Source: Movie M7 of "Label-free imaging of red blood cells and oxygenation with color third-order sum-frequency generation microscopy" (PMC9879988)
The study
The authors overlap two pulsed infrared laser beams in tissue and record, at the same time, third-harmonic (THG) and third-order sum-frequency (TSFG) light at three wavelengths around the Soret absorption band of hemoglobin. They test this label-free contrast on isolated red blood cells (RBCs), zebrafish embryos and adult zebrafish.

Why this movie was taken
To test the method with back-collected signal in a live animal, in superficial tissue above the skull, before going deeper. The fish is an anaesthetised adult casper (depigmented) zebrafish, imaged above the telencephalon; excitation 1030 and 1320 nm. No dye or fluorescent marker is used. Left: overlay of 440 nm (THG_2, red), 402 nm (TSFG_2, green) and 370 nm (TSFG_1, cyan), labelled z = 30 µm. Right: "RBC mask", a black-and-white automated segmentation calculated from the channels. Printed clock 0.0 to 85.7 s, 50 frames (about 1.75 s apart if evenly spaced). The scale bar's length is not printed; the related figure uses 50 µm, but this is not confirmed for the movie.

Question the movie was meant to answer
Can RBCs be told apart from other structures in a live adult fish over time, and how do they behave?

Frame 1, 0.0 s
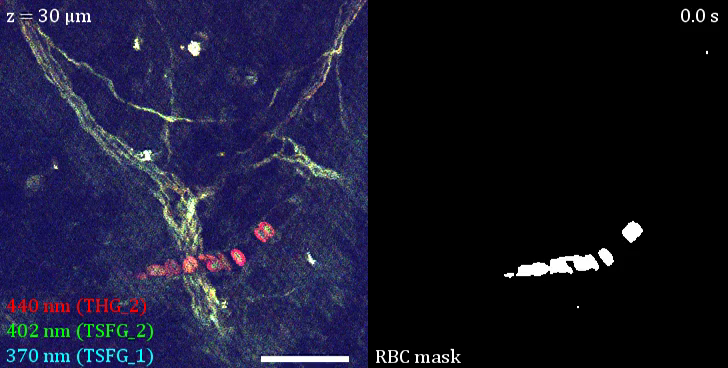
Red blood cells sit almost in single file along a gentle curve, most likely inside a capillary of the superficial tissue above the skull. Faint thin lines run along parts of both sides of the row and are probably the vessel wall. Fish red cells keep their nucleus and are flattened ellipsoids packed with hemoglobin; in narrow vessels the heartbeat normally drives them through one after another, delivering oxygen to the tissue. Hemoglobin's Soret absorption alters the third-order response differently at the three wavelengths, so these cells emit relatively strongly at 440 nm (THG_2) without any dye.

The branching bundles of fine fibres give a more balanced signal across the channels, so they lack that hemoglobin signature. They are probably cutaneous nerves: in mammalian peripheral nerve, 1300 nm excitation gives strong THG near 433 nm from myelin, while collagen is seen by second-harmonic light instead (PMC9109936). Nothing here identifies them directly. The few compact bright bodies remain unidentified.

The experiment asks whether this spectral difference can follow blood cells in a living fish. At the start, the mask picks out the row and excludes the fibres away from it, even just above and below where the row crosses the main bundle. Cells toward one end are crowded and merge in the mask, while two at the other end are well separated, so spacing is uneven. Their sharp outlines suggest slow or halted flow, but one frame cannot show which.

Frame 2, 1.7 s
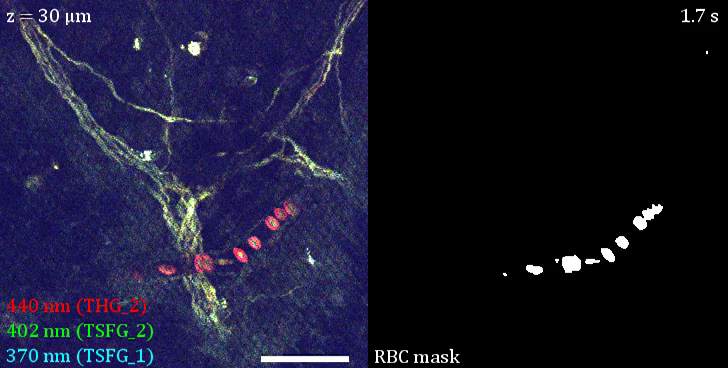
The red blood cells are moving: within 1.7 s the row has been rearranged along the same curve, while the fibres and compact bright bodies have stayed put. This rules out the halted flow I allowed for earlier and supports a fixed capillary guiding the cells, probably driven by the heartbeat. The cells that were crowded near the fibre bundle are now more spread out, and several occupy the far arm, where only one well-separated cell lay before. They could have advanced that way or been replaced by newcomers; with no cell identifiable in both frames, neither direction nor speed can be read.

The profiles range from narrow ovals to one broad cell at the fibre crossing, as expected of flattened cells turning in flow, though a thin sliver beside it may be a cell cut by scanning during movement. Paler centres in several cells could be their nuclei, which contain little hemoglobin. The mask follows the new arrangement and still rejects the fibres.

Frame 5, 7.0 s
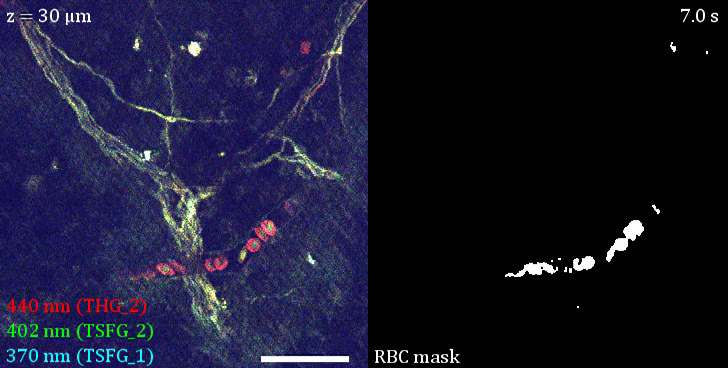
Blood keeps flowing through the same narrow path, with red cells spaced unevenly. They re-space along the curve from one scan to the next: strung along most of it at 3.5 s, split at 5.2 s by an empty stretch between the fibre crossing and a packed group on the far arm, then filled again by 7.0 s with close pairs and short clusters. Slower cells holding up those behind, uneven supply from upstream branches, or simply chance arrival could all give this. Cells still cannot be matched between scans, so direction and speed stay unknown.

At 7.0 s a cell with the strong THG_2 signature appears well away from the row, beside the other fibre bundle, with a fainter one a few cell lengths farther along. They are probably red cells in a second, sparsely filled vessel crossing this plane, though one appearance cannot prove that.

The mask catches only part of the stronger newcomer and breaks up at the crossing, where fibre signal probably mixes with the cells'. One narrow body in the row has a more balanced signal, perhaps from its orientation, or because it is another kind of blood cell.

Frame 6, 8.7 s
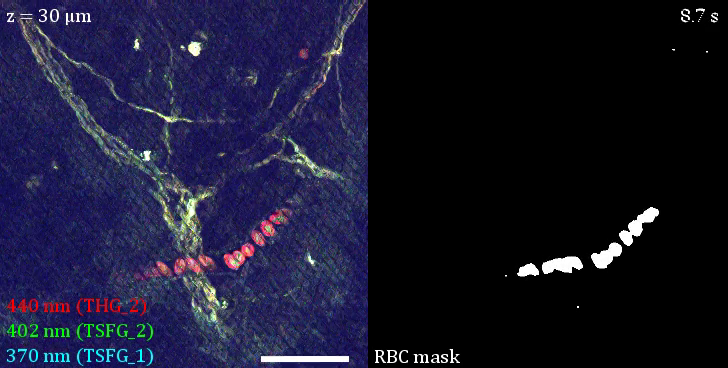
The capillary is now carrying a denser train: about ten red cells line the curve in short runs, where at 7.0 s there were fewer cells and wider gaps. Red cell filling therefore still varies from scan to scan, whether by clustering, uneven feeding from upstream or chance, and direction and speed still cannot be read. The narrow body with balanced signal is gone from its place, so it was probably in the bloodstream, perhaps a turned red cell or another blood cell, rather than part of the fixed tissue.

Near the other fibre bundle, a cell with the THG_2 signature lies only slightly displaced from the stronger one at 7.0 s. It may be the same cell, slow or lodged in a poorly perfused branch, but a replacement is possible. The mask now misses it almost entirely although it is plain in the overlay, so the mask can lose a red cell that the spectrum still shows.

The mask covers three closely spaced cells at the fibre crossing, so its break there at 7.0 s was probably partly a true gap, not just the mixed signal I suggested.

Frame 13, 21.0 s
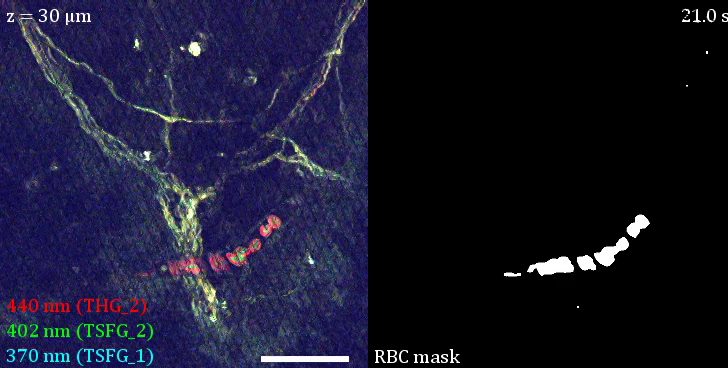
Red cells keep being carried through the capillary, and no pattern of spacing lasts: clusters and gaps change from scan to scan, and by 21.0 s the far tip, occupied at 8.7 s, is empty. With no trend toward filling or stopping, this looks like sustained but uneven perfusion. Direction and speed remain hidden. Cells fade at the end beyond the fibre crossing, probably because the vessel tilts out of the focal plane there.

Near the other fibre bundle, a cell with the THG_2 signature is clear at 10.5 s, only a faint trace at 12.2 s, then clear at 14.0, 15.7 and 17.5 s, and gone at 19.2 and 21.0 s. These sightings lie along a short line, and the cell at 14.0 s sits well away from the others, so cells probably pass through a sparsely filled second vessel; this makes the lodged cell I suggested unlikely. The mask ignores the cell at 14.0 s, although it is stronger in the overlay than the one it partly marks at 15.7 s.

The mask follows the main train but fragments at the crossing at 14.0 and 19.2 s, where the overlay also shows little cell signal.

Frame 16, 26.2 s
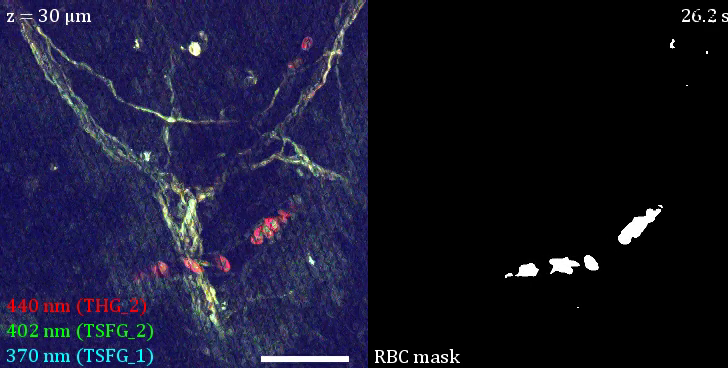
The capillary empties, fills and splits again within a few seconds. At 22.7 s cells line the stretch from beyond the fibre crossing to the bend, with one isolated cell far along the arm. By 24.5 s red cells fill almost the whole curve, the fullest it has been, with an overlapping cluster on the arm. By 26.2 s a wide, cell-free stretch, probably plasma, separates a similar cluster from three spaced bodies near the crossing. Slow cells holding up those behind could produce this, as could uneven supply or chance arrival. The gap's position shifts between scans, but cells may be replaced within 1.7 s, so that gives no direction.

Near the other fibre bundle, two cells with the THG_2 signature appear together at 26.2 s, in line, after none at 22.7 or 24.5 s. This strengthens the case for a second, sparsely fed vessel.

The mask catches part of only one of these two, and outlines a ragged star at the crossing, probably a cell distorted by motion during scanning or by mixed fibre signal.

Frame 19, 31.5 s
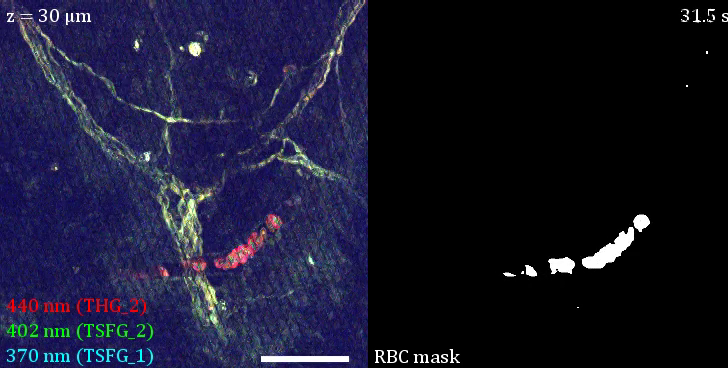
Red cells continue to pass with changing spacing, and the plasma gap of 26.2 s did not last. By 28.0 s a run lies at the fibre crossing, with one separate cell at the start of the arm and a close pair farther out. By 29.7 s cells are spaced along most of the curve, and by 31.5 s a tightly packed, overlapping train fills the bend, with one round cell just separate from it. Slower cells holding up those behind, uneven supply or chance would look the same; direction remains unreadable.

The round and narrow profiles fit flattened cells seen face-on or edge-on. An oval cell at 29.7 s has a paler, more balanced centre, supporting the idea of a hemoglobin-poor nucleus.

In the probable second vessel, one cell sits at 28.0 s almost where one lay at 26.2 s, so it either paused or was replaced. None shows at 29.7 s, and a faint one farther along the same line at 31.5 s escapes the mask. The mask also fuses the packed train, so it locates red cells better than it counts them.

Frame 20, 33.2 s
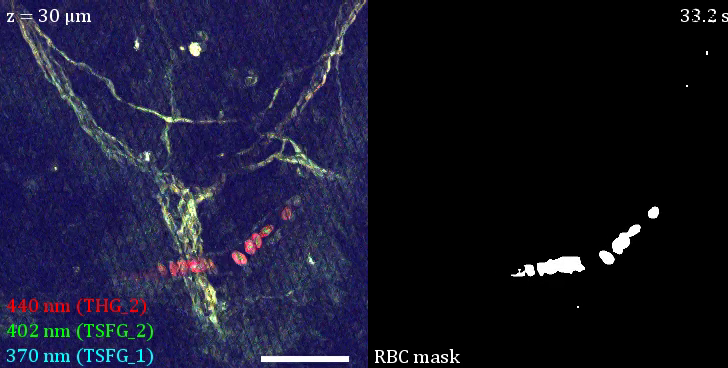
The packed train in the bend has broken up within one scan, so the crowding at 31.5 s was a passing cluster rather than a lasting blockage. The bend now holds a separate oval cell, a short touching group and, after a gap, one more cell on the far arm. Crowding is now greatest at the fibre crossing, where several narrow red cells stand side by side across the vessel. They are probably flattened cells seen nearly edge-on, stacked along the flow, though distortion during scanning could also narrow them. This may be a new train or the old one redistributed, so direction remains unreadable.

Several cells in the bend have centres with a more balanced signal inside a THG_2-rich rim, which further supports hemoglobin-poor nuclei.

The faint cell in the probable second vessel is gone, consistent with intermittent passage. The mask separates the spaced cells but fuses the stack at the crossing; its few tiny specks elsewhere stay fixed, so they are probably not circulating cells.

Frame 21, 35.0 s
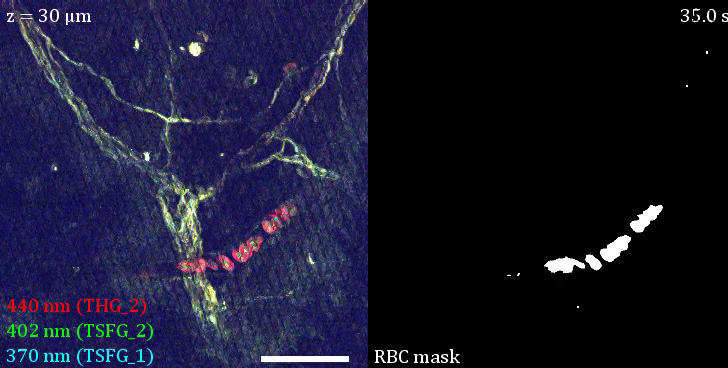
Red cells now crowd the bend and far arm as well as the fibre crossing, whereas the stretch beyond the crossing has nearly emptied. The cells form three close groups plus one separate narrow cell, and the wide plasma gap between crossing and bend at 33.2 s is gone. A stack carried from the crossing toward the arm would look like this, but so would a fresh train that entered during the 1.7 s between scans, so neither movement nor direction can be read from it.

Many cells lie with their long profile across the vessel, like tilted coins in a stack. Flattened cells may pack this way when closely spaced, though movement during scanning can also narrow their outlines. Balanced-signal centres remain visible in several, consistent with nuclei.

In the probable second vessel, a faint cell with the THG_2 signature has appeared beside the other fibre bundle, again fitting intermittent passage. The mask misses it, and it fuses the packed groups while still excluding the fibres away from the row.

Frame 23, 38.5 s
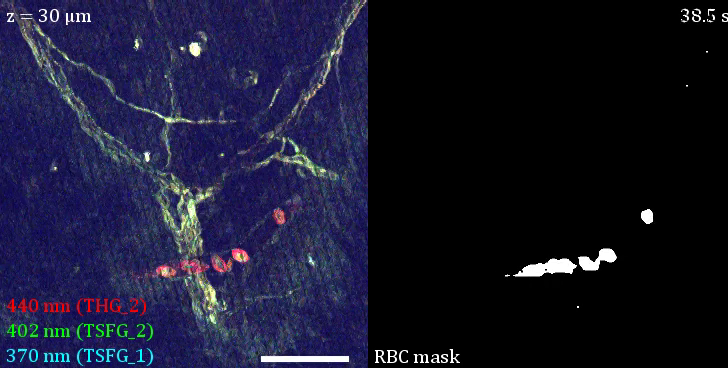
Red cell filling of the capillary has thinned and then bunched again, so the tight stacks of 35.0 s were short-lived. By 36.7 s the cells are strung out mostly singly from beyond the fibre crossing to the far arm. By 38.5 s a close group spans the crossing and the start of the bend, and a long stretch with no red cells, presumably plasma-filled, separates it from one cell on the arm. Slower cells, pulses of supply from upstream or chance could all do this; direction still cannot be read.

With the arm almost empty, the capillary wall stands out as two faint parallel lines that flank the empty stretch. They also lie beside the row at the start of the movie, so they are fixed structure rather than moving cells. If the scale bar is 50 µm they are about 11 µm apart, wide enough for roughly one red cell's length, which fits a capillary.

With less crowding, several cells show a THG_2-rich rim around a bright, balanced-signal centre, the clearest support so far for hemoglobin-poor nuclei.

The probable second vessel shows no cells at either time. The mask separates the spaced cells well at 36.7 s, but at 38.5 s it joins neighbours and adds a flat-edged tail beyond the crossing, probably not true cell shape.

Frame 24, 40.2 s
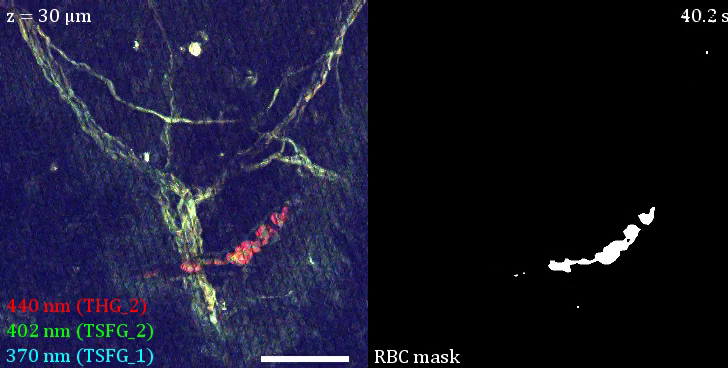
Red cells have refilled the plasma gap of 38.5 s: a tightly packed, overlapping train now runs through the bend and along the far arm, while only a small group remains at the fibre crossing. As between 33.2 and 35.0 s, crowding at the crossing is followed one scan later by crowding on the arm. That would fit flow from crossing to arm, but the reverse sequence occurred between 31.5 and 33.2 s, and fresh cells could have replaced the old ones, so direction stays open. Repeated bunching and clearing again suggests passing trains in a perfused capillary rather than a blockage.

Between the crossing and the bend, only a thin THG_2-rich strand is visible. It is probably an edge-on cell, or one that moved while being scanned.

No distinct cell shows in the probable second vessel. The mask fuses most of the train and joins it to the crossing group through the strand. One of its distant specks has vanished, so not all are as fixed as I said.

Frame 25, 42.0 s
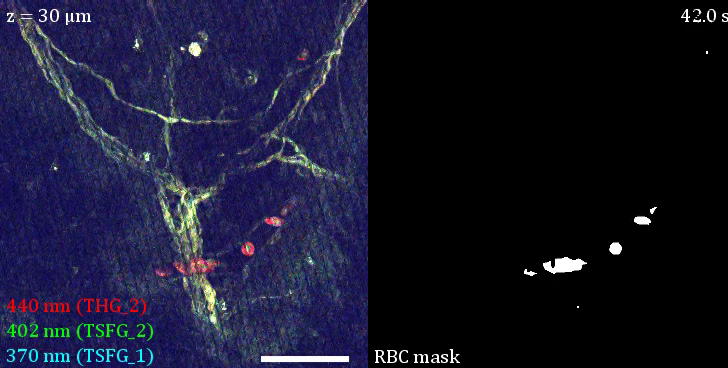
The capillary has cleared the packed train of 40.2 s from its bend and arm, leaving only two well-separated red cells and a sliver at the far tip, with presumably plasma between them. A close group of red cells now occupies the fibre crossing, and another small cell lies just beyond it. The blood was therefore only briefly crowded, as in earlier trains. Crowding went from arm to crossing this time, the reverse of the previous interval, so these shifts probably reflect cell turnover between scans and cannot give direction.

The two isolated cells show different faces of a flattened, nucleated cell: one is round with a THG_2-rich rim and a balanced-signal centre, probably its nucleus, and the other is a narrow oval, probably tilted.

A cell with the THG_2 signature has reappeared in the probable second vessel, again suggesting intermittent passage, but the mask misses it. The mask isolates the two spaced cells cleanly, yet fuses the crossing group and cuts a notch into it, probably where fibre signal mixes in.

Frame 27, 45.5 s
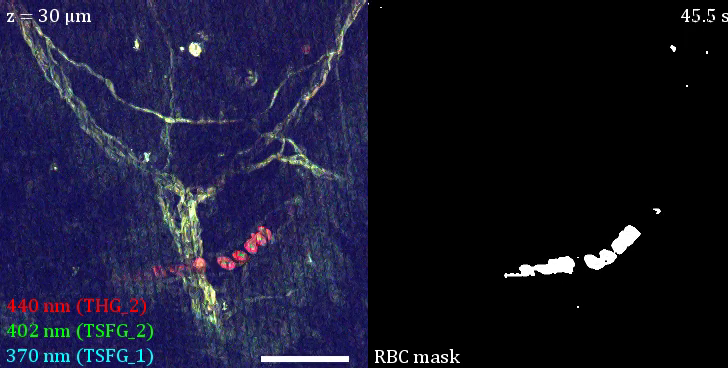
Red cells have bunched again in the capillary. At 43.7 s a group still fills the fibre crossing, with a tilted narrow cell and an oval one spaced along the bend and a small cluster on the far arm. By 45.5 s about half a dozen closely packed cells occupy the bend, leaving the far tip almost empty. Slower cells may hold up those behind, though uneven supply or chance spacing remains possible. The oval cell at 43.7 s lies close to where the round one was at 42.0 s, but its changed profile does not show whether it slowed and turned or was replaced.

Beyond the crossing, a faint, striped THG_2-rich line is visible again at 45.5 s, after that end was almost blank in most of the preceding scans. It is still fainter there than early in the movie. This supports a vessel tilting out of focus, with a small focus change probably hiding more of it over time, and cells probably moving during scanning. Balanced-signal centres persist in the packed cells, consistent with nuclei.

The probable second vessel shows no clear cell at 43.7 s but a faint one at 45.5 s, which the mask partly catches this time. In the main capillary, the mask still fuses neighbours.

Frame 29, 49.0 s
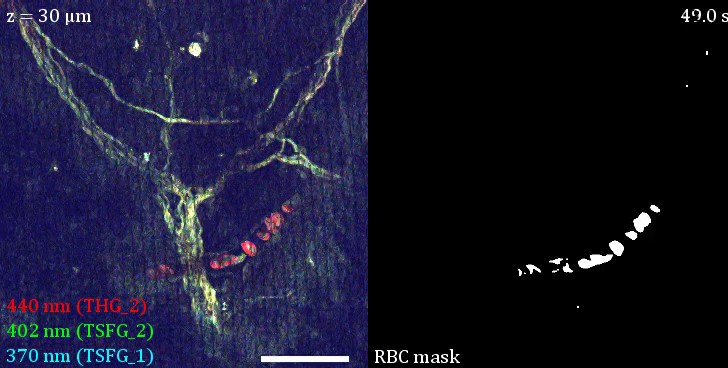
The capillary briefly filled with red cells and then thinned out again. At 47.2 s an almost unbroken train runs from beyond the fibre crossing to the far arm, so the far tip, almost empty at 45.5 s, is occupied again. By 49.0 s the bend and arm hold looser cells: an oval one, a small one, a short cluster and a lone cell at the tip. The crossing itself has lost its distinct cells. This again fits a passing train, from bunching behind slower cells or uneven supply, and direction remains unreadable.

Just past the crossing, a long, narrow THG_2-rich profile lies along the vessel rather than across it like the stacked cells. It is probably one or two flattened cells aligned with flow, though movement during scanning could stretch them.

The probable second vessel shows no cell at either time, consistent with sparse passage. The mask separates the spaced cells better, but leaves only fragments at and beyond the crossing, where cell signal is weak and mixes with the fibres'.

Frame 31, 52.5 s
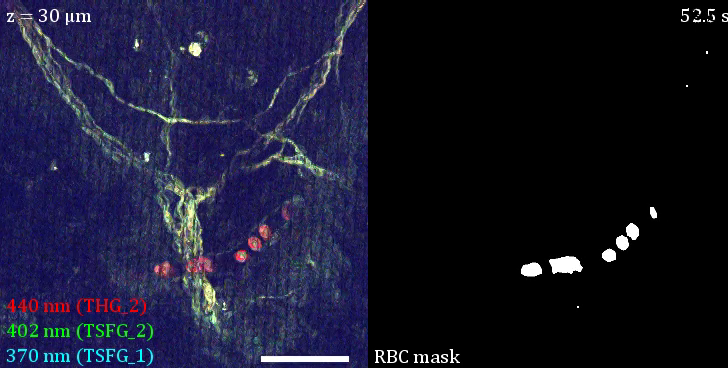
The capillary has thinned to mostly single red cells, then begun to fill again. At 50.7 s three well-separated cells line the bend and arm, with one or two at the fibre crossing and a faint one beyond. By 52.5 s three cells sit close together in the bend, a narrow, probably tilted cell lies near the tip, and small groups occupy the crossing and the stretch beyond it. The gap between crossing and bend persists, but different cells may border it, so direction stays unknown.

The spaced cells have smooth oval outlines and balanced-signal centres inside THG_2-rich rims, again consistent with nuclei. Such intact profiles suggest they moved little while being scanned.

A cell with the THG_2 signature appears beside the other fibre bundle at 50.7 s only, fitting brief passage through the probable second vessel; the mask registers barely a speck. At the crossing the mask fills a straight-edged block, at 50.7 s wider than the cell signal in the overlay, so it probably counts some fibre there as red cell.

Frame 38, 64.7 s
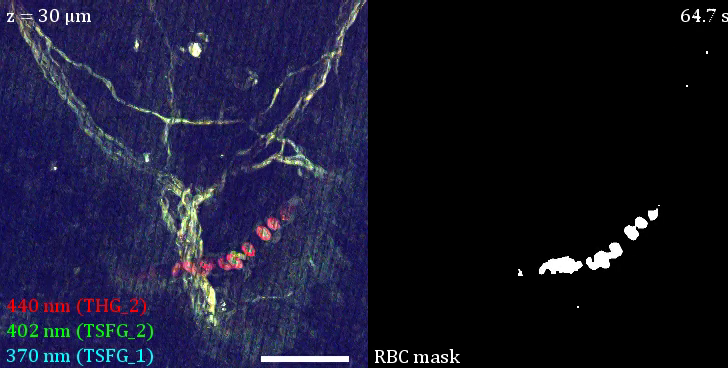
The capillary alternates between spaced and crowded red cells. At 54.2 s cells are strung along the whole curve, and at 56.0 s a cell-free, presumably plasma-filled stretch separates crossing from bend. Cells line most of the vessel again at 57.7 s, thin at 59.5 s, leave a gap before the arm at 61.2 s, form a nearly continuous train by 63.0 s, and by 64.7 s have loosened into short groups and nearly separate cells. Fuller scans are mixed with average ones, much as earlier in the movie, so they do not show a lasting rise in supply from upstream. Slower cells or chance spacing could cause the bunching. Direction remains unreadable.

A large round cell in the bend at 54.2 s and the cells there at 64.7 s again show balanced-signal centres, consistent with nuclei.

In the probable second vessel, one distinct cell appears at 56.0 s and a faint one at 61.2 s, fitting sparse passage. The mask reduces the first to a speck and misses the second. It also breaks up at the crossing at 56.0 s, fuses the train at 63.0 s, and loses most of the faint streak beyond the crossing at 64.7 s.

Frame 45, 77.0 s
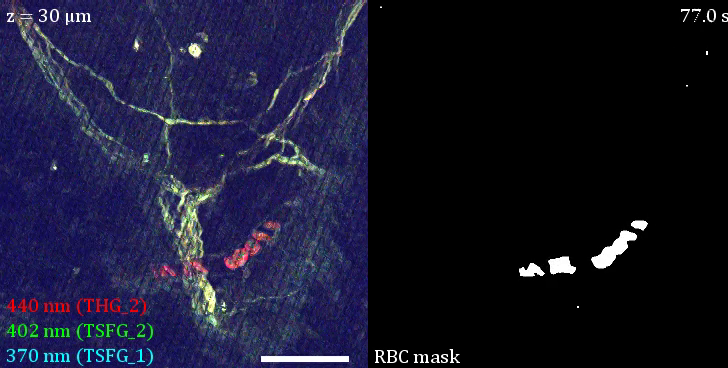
The capillary stays perfused, with red cell spacing still changing at every scan. Red cells form a nearly continuous row at 66.5 s. By 70.0 s a packed group just past the fibre crossing is separated from cells on the arm; at 71.7 s the row is again almost unbroken from beyond the crossing to the bend, and by 73.5 s the arm cells are loosely spaced. They bunch again at 75.2 s, and by 77.0 s a tight stack fills the bend, with small groups at and beyond the crossing and probably plasma between. Slower cells, uneven supply or chance could all explain this; direction remains unreadable.

In the probable second vessel, a cell with the THG_2 signature shows at 66.5 s, faintly at 71.7 and 73.5 s and again at 75.2 s, but not at 77.0 s, fitting sparse passage.

The mask catches only a crescent of the 75.2 s cell. At 70.0 s it breaks the packed group into strips while its usual fixed specks also vanish, so reduced detection probably adds to any motion distortion. At 75.2 s it errs the other way, filling the fibre crossing with a solid block where the overlay shows fibres but no red cell. Masked area is therefore an unreliable measure of red cell supply.

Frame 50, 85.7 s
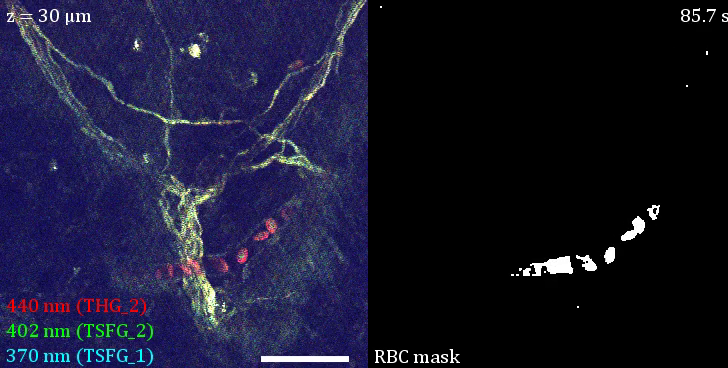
Red cells keep flowing unevenly through the capillary to the end of the movie, with no sign of stopping. The tight stack of 77.0 s has already opened by 78.7 s, and by 80.5 s cells are spaced along most of the curve. By 82.2 s they form two crowded groups, on the arm and around the crossing, with one narrow cell between; these then loosen into mostly separate cells by 85.7 s. The filling in one scan gives no hint of the next, as expected if the cells in view are largely replaced within 1.75 s, so direction and speed stay hidden.

At 80.5 s, large rounded cells show balanced-signal centres inside THG_2-rich rims, again consistent with nuclei.

In the probable second vessel, a faint cell shows at 80.5 s and a distinct one beside the other fibre bundle at 85.7 s, fitting sparse passage, but the mask misses both. The fixed fibres are also striped in this scan, so the mask's ragged pieces there need not reflect cell motion. Overall, the hemoglobin contrast separates flowing red cells from fibres. The mask is less reliable: it registers second-vessel cells only in one small part of their path, fuses crowded cells, and often fills the fibre crossing beyond the cells there.

